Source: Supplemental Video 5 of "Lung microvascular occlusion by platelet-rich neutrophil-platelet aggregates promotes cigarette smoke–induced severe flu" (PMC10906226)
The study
The authors expose male C57BL/6J mice to cigarette smoke or room air for 4 weeks, then give a mild intranasal dose of influenza A virus (PR/8/34 H1N1) or vehicle, and image the lung in live, anaesthetised, ventilated mice by multiphoton intravital microscopy.

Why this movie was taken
It is one of a set comparing treatment groups at days 2 and 4 after inoculation. By the text, this one is a smoke-exposed, infected mouse at day 2; the frames carry no treatment label. Single panel. Purple (pseudocolour) is FITC-dextran in the blood, marking the microcirculation; red is anti-Ly6G, marking neutrophils; green (pseudocolour) is anti-CD49b, marking platelets. Red and green together mean neutrophils with bound platelets. Erythrocytes are unlabelled and appear as dark cells within the purple vessels. The printed clock runs from 0.00 to 5.10 s over 79 frames (about 15 per second). The bar is unlabelled in the movie; the matching figure gives 50 µm.

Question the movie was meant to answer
How do neutrophils, platelets and blood flow appear in the lung microvessels at this time point?

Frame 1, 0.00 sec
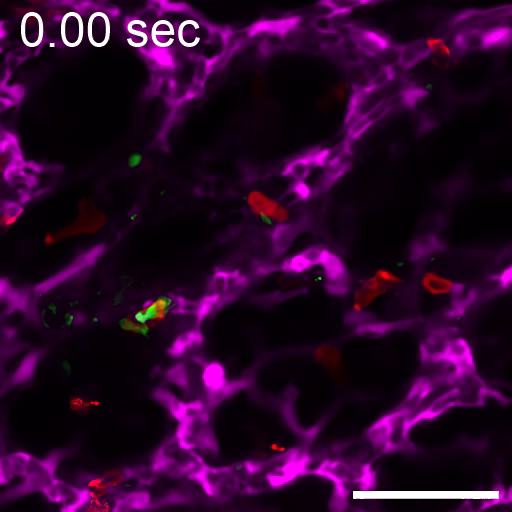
The alveolar capillary bed is a dense mesh of narrow vessels wrapped around air spaces, and here FITC-dextran plasma outlines it around the dark alveoli. Erythrocytes exclude the dextran, so the small dark gaps inside the labelled segments are probably red cells, and their movement will show which segments are flowing. Mouse lung capillaries are often narrower than a neutrophil, so even in healthy lung neutrophils must deform to pass and many pause, forming a marginated pool. Infection and smoke can stiffen neutrophils and activate endothelium and platelets, lengthening these stops. The experiment asks whether, two days after mild influenza in a smoke-exposed mouse, neutrophils and platelets lodge together and disturb flow.

About ten Ly6G-positive bodies are scattered through the field. Several are elongated, about 15 µm long, as expected of neutrophils squeezed into capillaries. Most carry little or no CD49b. One neutrophil or small cluster is heavily overlaid with CD49b, suggesting bound platelets, and another has a single platelet-sized spot at its edge. Smaller Ly6G specks may be cell fragments or out-of-plane cells. Dextran is faint around some neutrophils, which could mean poor perfusion or vessels out of focus; one frame cannot distinguish these, or arrested cells from passing ones.

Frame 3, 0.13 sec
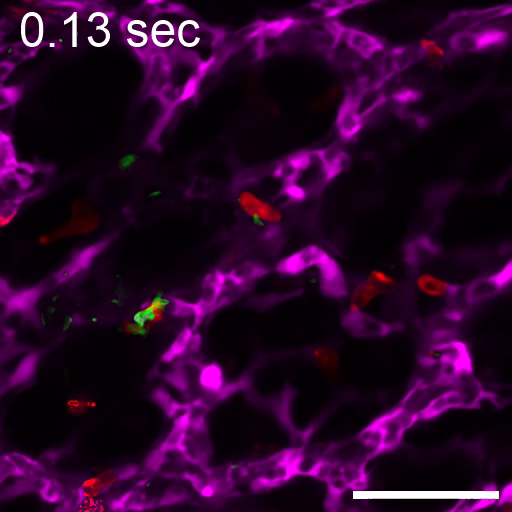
Blood is moving through much of this capillary bed while the larger neutrophils stay lodged. In the well-labelled septa, the dark gaps in the FITC-dextran rearrange from one image to the next, as expected when erythrocytes pass through and displace plasma. This supports the earlier reading of the gaps as red cells, although they change too much between images to trace individual cells or give a flow direction.

The larger Ly6G-positive cells hold their shape and place among their neighbours. Their common drift of about 1–3 µm is shared with the vessels, so it is probably tissue motion from ventilation or heartbeat, not crawling. The elongated central neutrophil keeps the CD49b spot on its flank, and the heavily decorated one keeps its coat, which favours bound platelets over chance overlap. Some small free CD49b specks change position or vanish, as does one Ly6G speck, so these may be passing in blood or leaving focus. A stop of 0.13 s is still too short to separate normal margination from abnormal arrest.

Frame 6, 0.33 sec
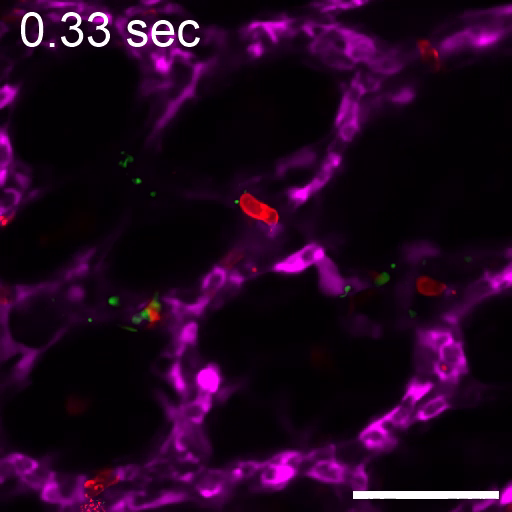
The lung's ventilated or beating tissue has probably brought a slightly different depth of the alveolar wall into focus. Between 0.13 and 0.20 s, a thin septum and several Ly6G-positive cells fade together while alveolar spaces look wider, too abrupt and widespread for neutrophils detaching. The smaller CD49b coat on the decorated neutrophil and the missing flank spot on the central one therefore do not show platelet loss.

The central neutrophil stays lodged, and this depth shows a different platelet-sized CD49b spot at its upper end at 0.26-0.33 s. A CD49b body about 4-5 µm long also appears, capping the fading end of the elongated neutrophil beside the bent capillary. It is larger than mouse platelets measured elsewhere with this marker, about 2.8 µm (PMC3176312), so it may be a small aggregate lying against that cell.

Flow is uneven: dark erythrocyte gaps keep rearranging in the nearby septum, whereas the bent capillary keeps a similar gap and an evenly dextran-filled arm ending near a persistent CD49b spot. That arm is dimmer than the plasma just upstream, so it may be partly out of plane with its red cells blurred, rather than red-cell-poor.

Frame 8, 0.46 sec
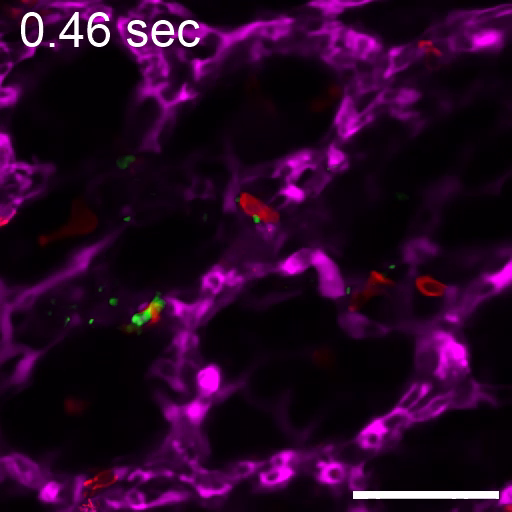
The alveolar wall has swung back toward its earlier depth, and the neutrophils and platelets that faded reappear in place, so they stayed lodged while the tissue moved around them. The central neutrophil regains the CD49b spot on its flank, faintly at 0.39 s and clearly at 0.46 s, as the spot at its upper end fades. The two are therefore probably separate platelets at different depths. The decorated neutrophil regains most of its coat by 0.39 s, which supports the view that no platelets were lost. One such return is too little to say whether breathing or heartbeat drives it.

As the possible platelet aggregate leaves view, the elongated neutrophil it capped comes back at the place it held at the start. The aggregate probably sits on or against one end of that cell, slightly displaced in depth, but adhesion is unproven.

Erythrocyte gaps keep changing in the septa. In the bent capillary's upper arm a dark gap is still present near the bend, changed in outline, so there is no sign yet that a red cell has moved on. The descending arm remains evenly filled and dimmer.

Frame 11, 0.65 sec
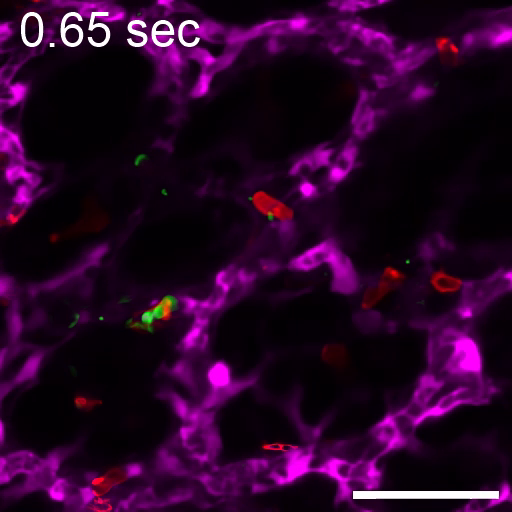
The large neutrophils remain lodged through a larger swing of the tissue, which brings another depth of the alveolar wall into view. At 0.52-0.59 s the septa thin and the decorated neutrophil's CD49b coat vanishes, leaving Ly6G signal at that site. Ly6G-positive profiles also fill the narrow septum between it and the central neutrophil, one of them a slender outlined rod. These may be other neutrophils squeezed into capillaries at this depth, or parts of the same ones, and they carry little or no CD49b.

By 0.65 s the coat and the central neutrophil's flank spot are back, on cells shifted about 3-5 µm with their vessels. Platelets that return in place on the same cells are probably attached.

The CD49b body of about 5 µm also returns with the shifted plane, then gives way again to the elongated neutrophil, which supports a small lodged aggregate at a slightly different depth.

Dark gaps occupy the upper arm of the bent capillary, consistent with red cells there, while the descending arm stays evenly filled.

A flattened Ly6G outline appears near the lower septum at 0.65 s only. It may be a neutrophil passing fast enough for scanning to distort it, or one just entering focus.

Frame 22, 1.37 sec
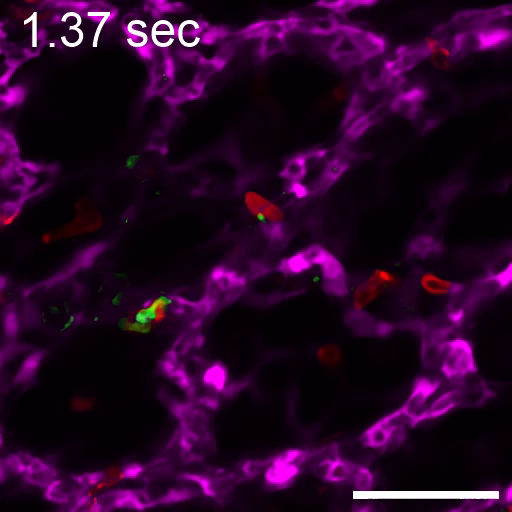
The large neutrophils stay lodged while red cells keep passing around them, so over 1.37 s their arrest has not stopped flow through the wider bed. The central neutrophil and the CD49b-coated one remain in the same vessels with their platelet signal, despite repeated shifts in depth. The next large swing, at 1.18-1.24 s, comes about 0.65 s after the last and brings the same Ly6G-positive profiles back into the narrow septum, so these cells are lodged too. That rhythm, roughly 90 per minute, fits ventilation better than a mouse heartbeat. The roughly 5 µm CD49b aggregate again caps the end of the elongated neutrophil, both in view at 0.92 s, which strengthens the case for contact without proving adhesion.

In the wide junction of the lower septum, dextran-rich plasma alternates with dark gaps, as expected if red cells arrive in groups. The bent capillary's upper arm also changes its gaps, but its descending arm remains even and dim. Undiluted plasma should look bright, so blurring by depth is at least as likely there as exclusion of red cells.

The flattened Ly6G outline at the lower septum reappears at 1.05 s in nearly the same tissue position, so it is more likely a lodged cell at the edge of focus than the fast passing neutrophil suggested earlier.

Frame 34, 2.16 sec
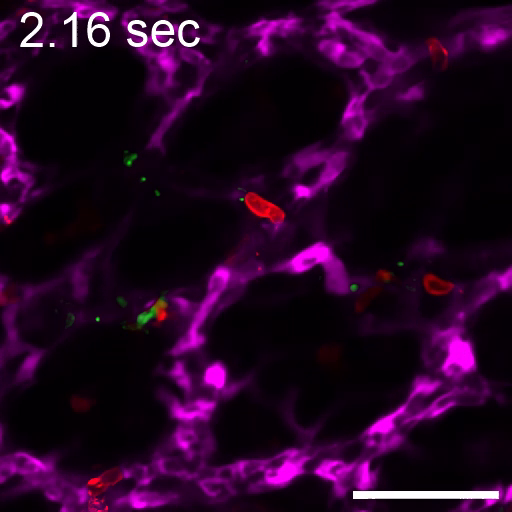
The arrested neutrophils and platelets stay put through 2.16 s, while red cells still appear to pass through neighbouring septa, where the dark gaps keep regrouping. The central neutrophil keeps its constricted, elongated form, as if moulded to its capillary. The decorated neutrophil's CD49b coat disappears at 1.83-1.90 s, in the third large swing, but returns in place, so its platelets have probably stayed bound. The same Ly6G-positive profiles fill the narrow septum during that swing.

At the bent capillary, two CD49b spots are visible together at 1.63 and 1.77 s, one inside the bend and one at the end of the descending arm. They are therefore separate platelets or small aggregates, not one moving body. The descending arm stays even but dimmer than the upper arm, so neither blockage nor exclusion of red cells can be inferred from it. The upper arm's gap comes and goes largely with depth shifts, so the red-cell exchange I inferred there is less certain.

A round, dextran-rich body beside the alveolus below the bent capillary is mostly bright, but a dark notch cuts into its edge at 1.44-1.50 s and gaps cross it at 1.83 and 1.96 s. That fits a vessel segment filled mainly with plasma, which red cells enter now and then.

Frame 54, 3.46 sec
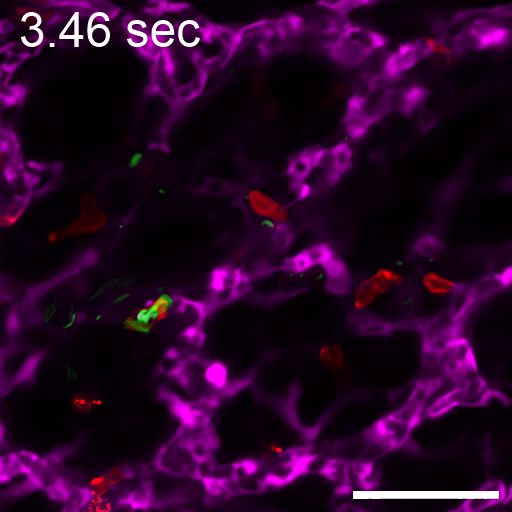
The central neutrophil stays lodged, but one of its platelets has shifted. Until 2.48 s the CD49b body touched the cell's lower flank. From 2.81 s it lies about 2 µm farther along and outward, with a gap of about 1 µm between the labelled edges, and it keeps that new place through the next swing to 3.46 s. The neutrophil's outline is unchanged and the gap shows at several depths, so the platelet has probably moved, perhaps loosening its contact; a thin unlabelled tether or contact out of plane remains possible. The spot at the cell's upper end is clear at 2.68-2.75 and 3.33-3.40 s as the plane passes, so it is a second platelet at another depth.

The CD49b-coated neutrophil returns in place. At 2.55-2.62 and 3.20-3.27 s the same Ly6G-positive profiles, without clear CD49b, again fill the narrow septum.

Red-cell gaps in the bent capillary's upper arm rearrange while focus is steady from 2.81 to 3.07 s, strengthening the case for red-cell exchange there. Its descending arm stays even and dim.

The round dextran-rich body shows another dark gap at 2.81 s, gone by 2.88 s, again as if a red cell crossed a perfused segment; a phagocyte would not clear and refill so fast.

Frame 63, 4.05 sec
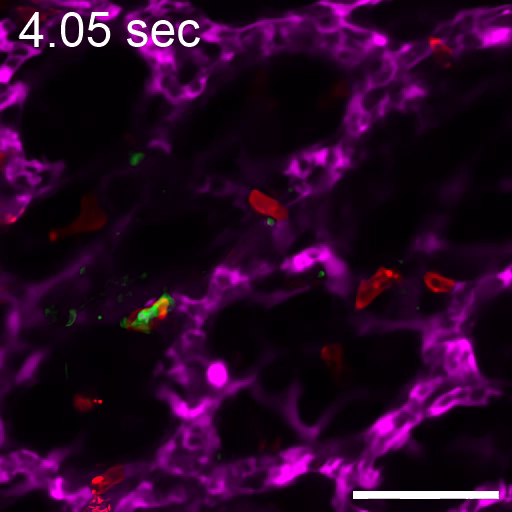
The same neutrophils stay wedged while plasma and red cells keep moving past them, and the lung's next swing in depth, at 3.79-3.86 s and again about 0.6 s after the last, fits a ventilator breath. The central and CD49b-coated neutrophils return in place afterward. At the swing's extreme, Ly6G-positive profiles again fill the narrow septum near the coated cell, with little CD49b. Their return at the same phase supports neutrophils also lodged at another depth, mostly without platelets.

The CD49b body beneath the central neutrophil holds its new place, still about 1 µm clear of the cell's labelled edge, so its displacement was not a passing effect of one breath. The upper-end spot shows at 3.92 s, as the plane returns, and is out of view at 4.05 s. It comes and goes with depth rather than detaching.

In the bent capillary's upper arm, gaps thin out between 3.46 and 3.66 s while focus is nearly steady, leaving one near the bend, and two show again by 4.05 s, fitting intermittent red-cell passage. Its descending arm stays even and dim. The flattened Ly6G outline shows repeatedly at the lower septum from 3.46 to 3.66 s and again at 3.99 s, supporting a lodged cell at the edge of focus.

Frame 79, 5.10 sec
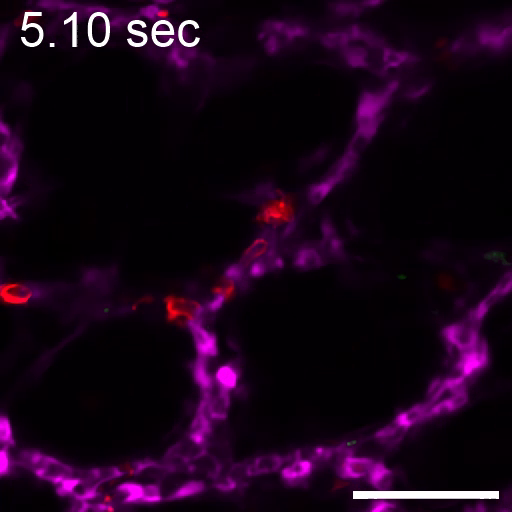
The lodged neutrophils stay in place to the end while red cells keep passing through the septa around them. Another breath-like swing, about 0.6 s after the last, brings the same Ly6G-positive profiles into the narrow septum at 5.10 s as at 4.51 s. They have now returned at every large swing, which strengthens the case for neutrophils arrested at a second depth, mostly without platelets. Between swings, the coated neutrophil returns with its CD49b coat, still present at 4.97 s. The central neutrophil's lower platelet stays about 1 µm clear of its labelled edge through 4.97 s and never returns to its first contact. The upper spot shows again at 4.25-4.32 and 4.58 s, still in place.

Gaps shift in the bent capillary's upper arm from 4.71 to 4.84 s, while its descending arm stays even and dim. The round dextran-rich body shows a brief dark gap at 5.03 s, again favouring a perfused segment.

Over 5 s, then, neutrophil arrest, with platelets on some cells, coexists with continuing red-cell flow in the septa; whether any segment is obstructed, and whether the arrest is normal margination or pathological, cannot be told here.

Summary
In this alveolar capillary bed, neutrophils stay wedged in vessels about as narrow as themselves, while plasma and red cells move through the connected mesh around them. From 0.00 to 4.97 s, the larger Ly6G-positive cells kept their places among their neighbours whenever their plane was in focus. One neutrophil or small cluster kept a heavy CD49b coat. The central one, about 15 by 6 µm, had two separate platelet-sized spots. The upper-end spot recurred in place as the plane passed its depth (0.33, 2.16, 3.33, 4.58 s). The lower one touched the flank until 2.48 s, then lay about 2 µm away from its first position, with a gap of about 1 µm from 2.81 s onward, so that contact probably loosened. A CD49b body about 4–5 µm long repeatedly capped the end of another elongated neutrophil (0.33, 0.92, 3.33 s). Many other neutrophils carried little CD49b.

Red-cell gaps regrouped in many septa throughout. The tissue swings about every 0.65 s, roughly 90 per minute, which fits ventilation better than heartbeat. The 0.20–0.33 s view is an intermediate depth, not the extreme of that swing. Each large swing, from 0.52–0.59 to 5.03–5.10 s, exposed the same Ly6G-positive profiles in a narrow septum, mostly without platelets.

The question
Partly. Neutrophils appear as single, often elongated cells lodged in capillaries (0.00, 1.37, 3.46 s). Platelets are mostly small, scattered bodies, with only a few on neutrophils; the coated neutrophil is the clearest pairing (0.00, 1.37, 3.46 s). Blood flow continues in many septa, shown by changing dark gaps, for example from 4.71 to 4.84 s. No large neutrophil–platelet plug stopping flow is visible in this field.

The movie cannot say whether smoke or infection caused this. It has no control, lasts 5 s, and shifts in depth, so normal margination, abnormal arrest and flow speed remain unresolved. In a longer companion movie, whose treatment I cannot identify, nearly all Ly6G positions were still occupied after a few seconds but fewer than half after 2 min, so a 5 s stop alone does not show abnormal arrest.

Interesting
1. A broken CD49b ring about 10 µm wide, without clear Ly6G, persists beside the coated neutrophil, on the side away from the bent capillary (0.00, 1.37, 3.46 s). It could be platelets around another leukocyte, or a natural killer cell: injected anti-CD49b also labels mouse NK cells, which are larger and fainter than platelets (PMC3176312). The ring is clear; its identity is uncertain. Test: add CD41 and NKp46 labels.

2. Dim Ly6G-positive bodies sit in dextran-poor regions, one beside the central lower alveolus (0.00, 1.37, 3.46 s). They could be neutrophils in unperfused capillaries, in air spaces, or simply out of focus. Confidence is low. Test: label endothelium and air space separately, and take breath-gated stacks.

3. The bent capillary's descending arm stays even, without clear red-cell gaps, while its upper arm shows them. The arm is only about half as bright as upper-arm plasma, so depth blur is as likely as diverted red cells. The CD49b spot at its end comes and goes with depth (clear at 0.33, 2.16, 4.58 s), so obstruction is only a guess. Test: label red cells, image faster in breath-gated stacks, and deplete platelets.

